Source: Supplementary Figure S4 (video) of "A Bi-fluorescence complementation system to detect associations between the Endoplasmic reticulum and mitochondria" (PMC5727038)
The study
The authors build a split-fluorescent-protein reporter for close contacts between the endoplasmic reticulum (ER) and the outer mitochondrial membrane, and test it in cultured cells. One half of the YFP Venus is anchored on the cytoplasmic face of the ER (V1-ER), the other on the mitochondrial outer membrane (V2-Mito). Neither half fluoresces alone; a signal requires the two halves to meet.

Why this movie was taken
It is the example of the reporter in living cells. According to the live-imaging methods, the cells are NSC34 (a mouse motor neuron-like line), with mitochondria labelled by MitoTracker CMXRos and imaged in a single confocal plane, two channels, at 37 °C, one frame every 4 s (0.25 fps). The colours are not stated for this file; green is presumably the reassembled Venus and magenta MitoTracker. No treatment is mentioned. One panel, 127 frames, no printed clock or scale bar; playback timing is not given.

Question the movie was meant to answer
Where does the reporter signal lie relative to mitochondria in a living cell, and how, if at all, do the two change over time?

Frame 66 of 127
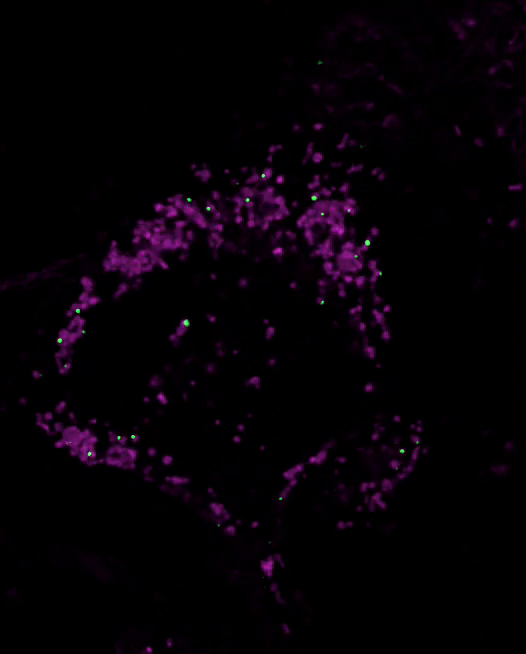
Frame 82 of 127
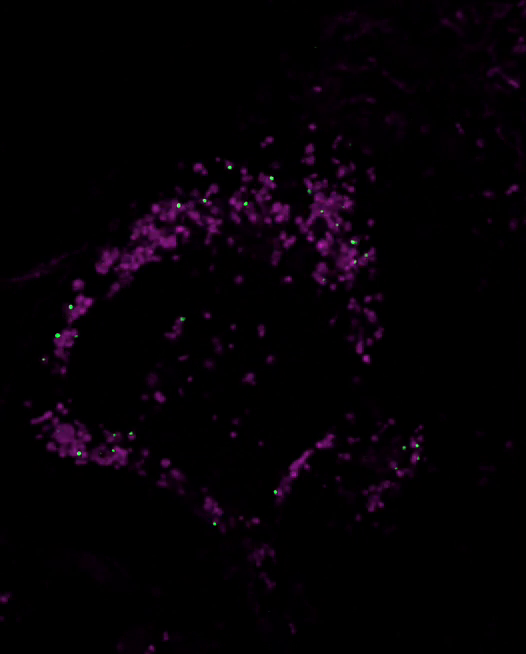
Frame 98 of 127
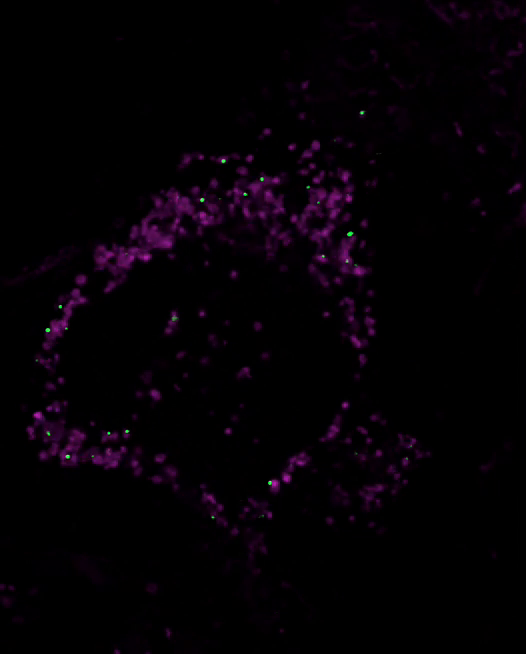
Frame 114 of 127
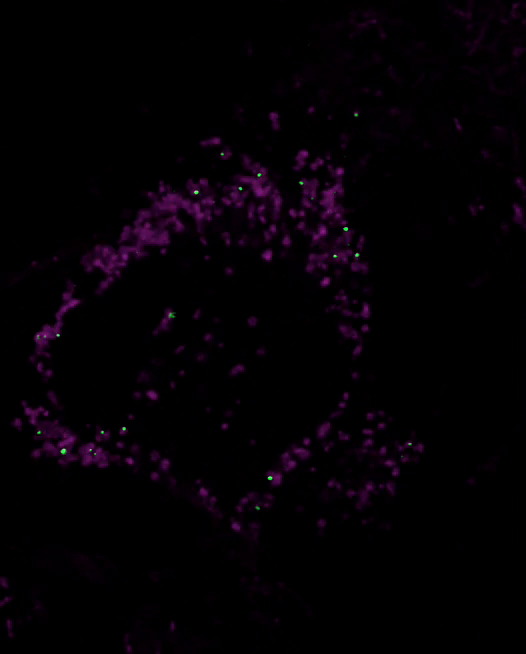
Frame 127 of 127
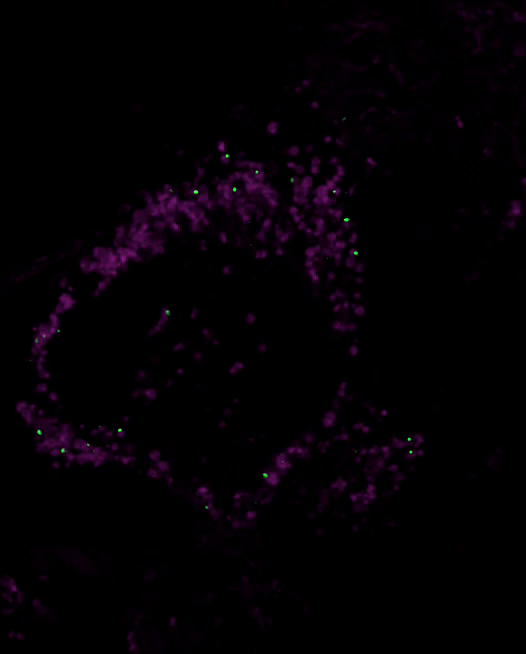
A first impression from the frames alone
One large round body suddenly loses MitoTracker but keeps its outline and its Venus contact. Frames: the body still shows as a bright disc around frames 82-87. Earlier frame-by-frame notes record a drop to about half or less within two to three frames near frame 95, while neighbours keep their dye. A faint disc and an edge Venus punctum remain (frames 101-116). Knowledge: laser-excited CMXRos can cause loss of mitochondrial potential in another cell line (PMC6009383). Inference: a swollen mitochondrion depolarised or became leaky in an all-or-none way, and the ER contact outlived this. If so, the reporter follows membrane apposition, not mitochondrial function.

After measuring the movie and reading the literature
A large round body abruptly loses mitochondrial dye
In one living cell, the largest round mitochondrion-like body abruptly lost about half of its dye signal relative to the rest of the cell, mostly within eight seconds, while its surroundings kept theirs; light damage from imaging is the likeliest cause but was not tested.

The tests that would name a cause are missing: no potential probe, no matrix marker, no z-stack, no light-dose series, and only one event in one cell.

The observation itself holds. The largest round body, at the left corner of this NSC34 cell, is evenly filled with MitoTracker from the first frame. Between frames 94 and 96, about 8 s, its median signal falls from 82 to 20 and then settles near 34. Ten-frame means before and after are 73.6 and 33.8, while the brightest mitochondria of the frame keep 0.92 of their signal. Frame 96 lies 8.2 residual SD below the body's own trend. The fall is confined to about 16 px of its centre; farther rings are unchanged.

A dim disc of similar radius remains to about frame 117, with a softer edge at first, and then loses its shape. Sharpness of the neighbours does not change. These points speak against a slide out of focus, but not decisively. Another body in the same cell, also with a Venus spot, dimmed to a faint patch at frames 22-24 while nearby dots stayed bright, and was bright again by frames 28-32. Local movement in depth can therefore imitate dye loss here. In the main event the Venus spot also dips at frame 96, exactly when the disc is darkest. What separates the main event is that the spot recovers and the dye does not, for the remaining 31 frames.

The likeliest cause is that a swollen mitochondrion lost its potential or inner-membrane seal and free dye escaped. This is inferred. CMXRos with confocal laser light is reported to cause loss of potential (abstract), and CMXRos-stained mitochondria under structured illumination brighten, lose dye and swell. The cell had been scanned for about six minutes with steady fading. One brighter frame precedes the fall, and no halo of escaped dye was detected.

The second half of the claim fails. A Venus spot stays at the edge, but reassembled split proteins are described as irreversible, so its presence does not show a lasting contact, nor that the reporter ignores mitochondrial function. The spot flickers strongly and had returned at frame 92; it may sit on a small neighbour.

Only one of two large bodies showed a clear step, and the second could not be followed well. The paper reports nothing of this and cites the video only as an example. It is a single case of a known kind, useful as a caution.

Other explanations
1. Local movement in depth: about 22%. For: single plane, creeping cell, reversible fading of another body with sharp bright neighbours, coincident punctum dip at frame 96, softer edge at 98-103. Against: the main body's dye does not come back in 31 frames, the punctum does return, radius is kept to about frame 117, neighbour sharpness is unchanged.
2. Rupture or dye loss from a degradative body holding dye (autolysosome, mitophagosome): about 11%. For: size, uniform filling, small mitochondria clinging to it, no marker to exclude it. Against: a mitochondrial reporter punctum at its edge, though it may belong to a neighbour.
3. Fission or handing dye to neighbours: about 5%. For: neighbours rearrange slightly at frames 94-95. Against: outline kept; integrated signal within 16 px falls from 42,000 to 21,000 and no ring out to 45 px gains comparably.
4. Bleaching alone: about 2%. It is global and gradual.
5. Compression or display scaling: about 2%. The file is blocky, but the step lasts and no global jump occurs.

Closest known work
Nearest, PMC8161535 (opened, passages): CMXRos under Hessian-SIM in COS-7 cells. Same: brightening, then dye loss, with swollen round mitochondria; the authors invoke depolarisation and dye diffusion. Differs: whole-image averages, other microscope and dose, no contact reporter. Left as new here: only a single-body time course (1 event) with a BiFC punctum beside it.
PMC6009383 (opened; only the abstract is held): CMXRos plus confocal laser causes loss of potential in human 143B cells; deliberate irradiation, population readout.
PMC11853634 (opened, passages): CMXRos, Red FM and TMRM under continued laser light give a reversible pearl-necklace shape in fibroblasts; not dye loss from one body.
PMC3587568 (opened, passages): spontaneous TMRM fluctuations of individual neuronal mitochondria; reversible dye, no lasting loss with a remnant.
PMC12713337 (opened, passages): review stating that BiFC complementation is irreversible.
PMC8278022 (not opened; abstract seen): spontaneous transient depolarisation of individual mitochondria.

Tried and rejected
Focus test: neighbour sharpness steady and outline kept, but edge softer at 98-103; with the reversible fading of another body this lowers confidence. Rings and dim-pixel halo: no escape of dye seen; insensitive because black is clipped and frames are 4 s apart. Automatic small-blob search: dominated by tracking losses, discarded. Broad-blob search: the main body at 0.51 lies just above the 0.1st percentile (0.48) and is the fourth strongest, not the strongest; the three above it were all viewed. A fixed-position trace of the x 374 body loses it once it moves left, so only the images are used. Second large body: two tracks, inconclusive. A rise of the punctum because of the event: rejected, since it rose at frame 92 and flickers strongly.

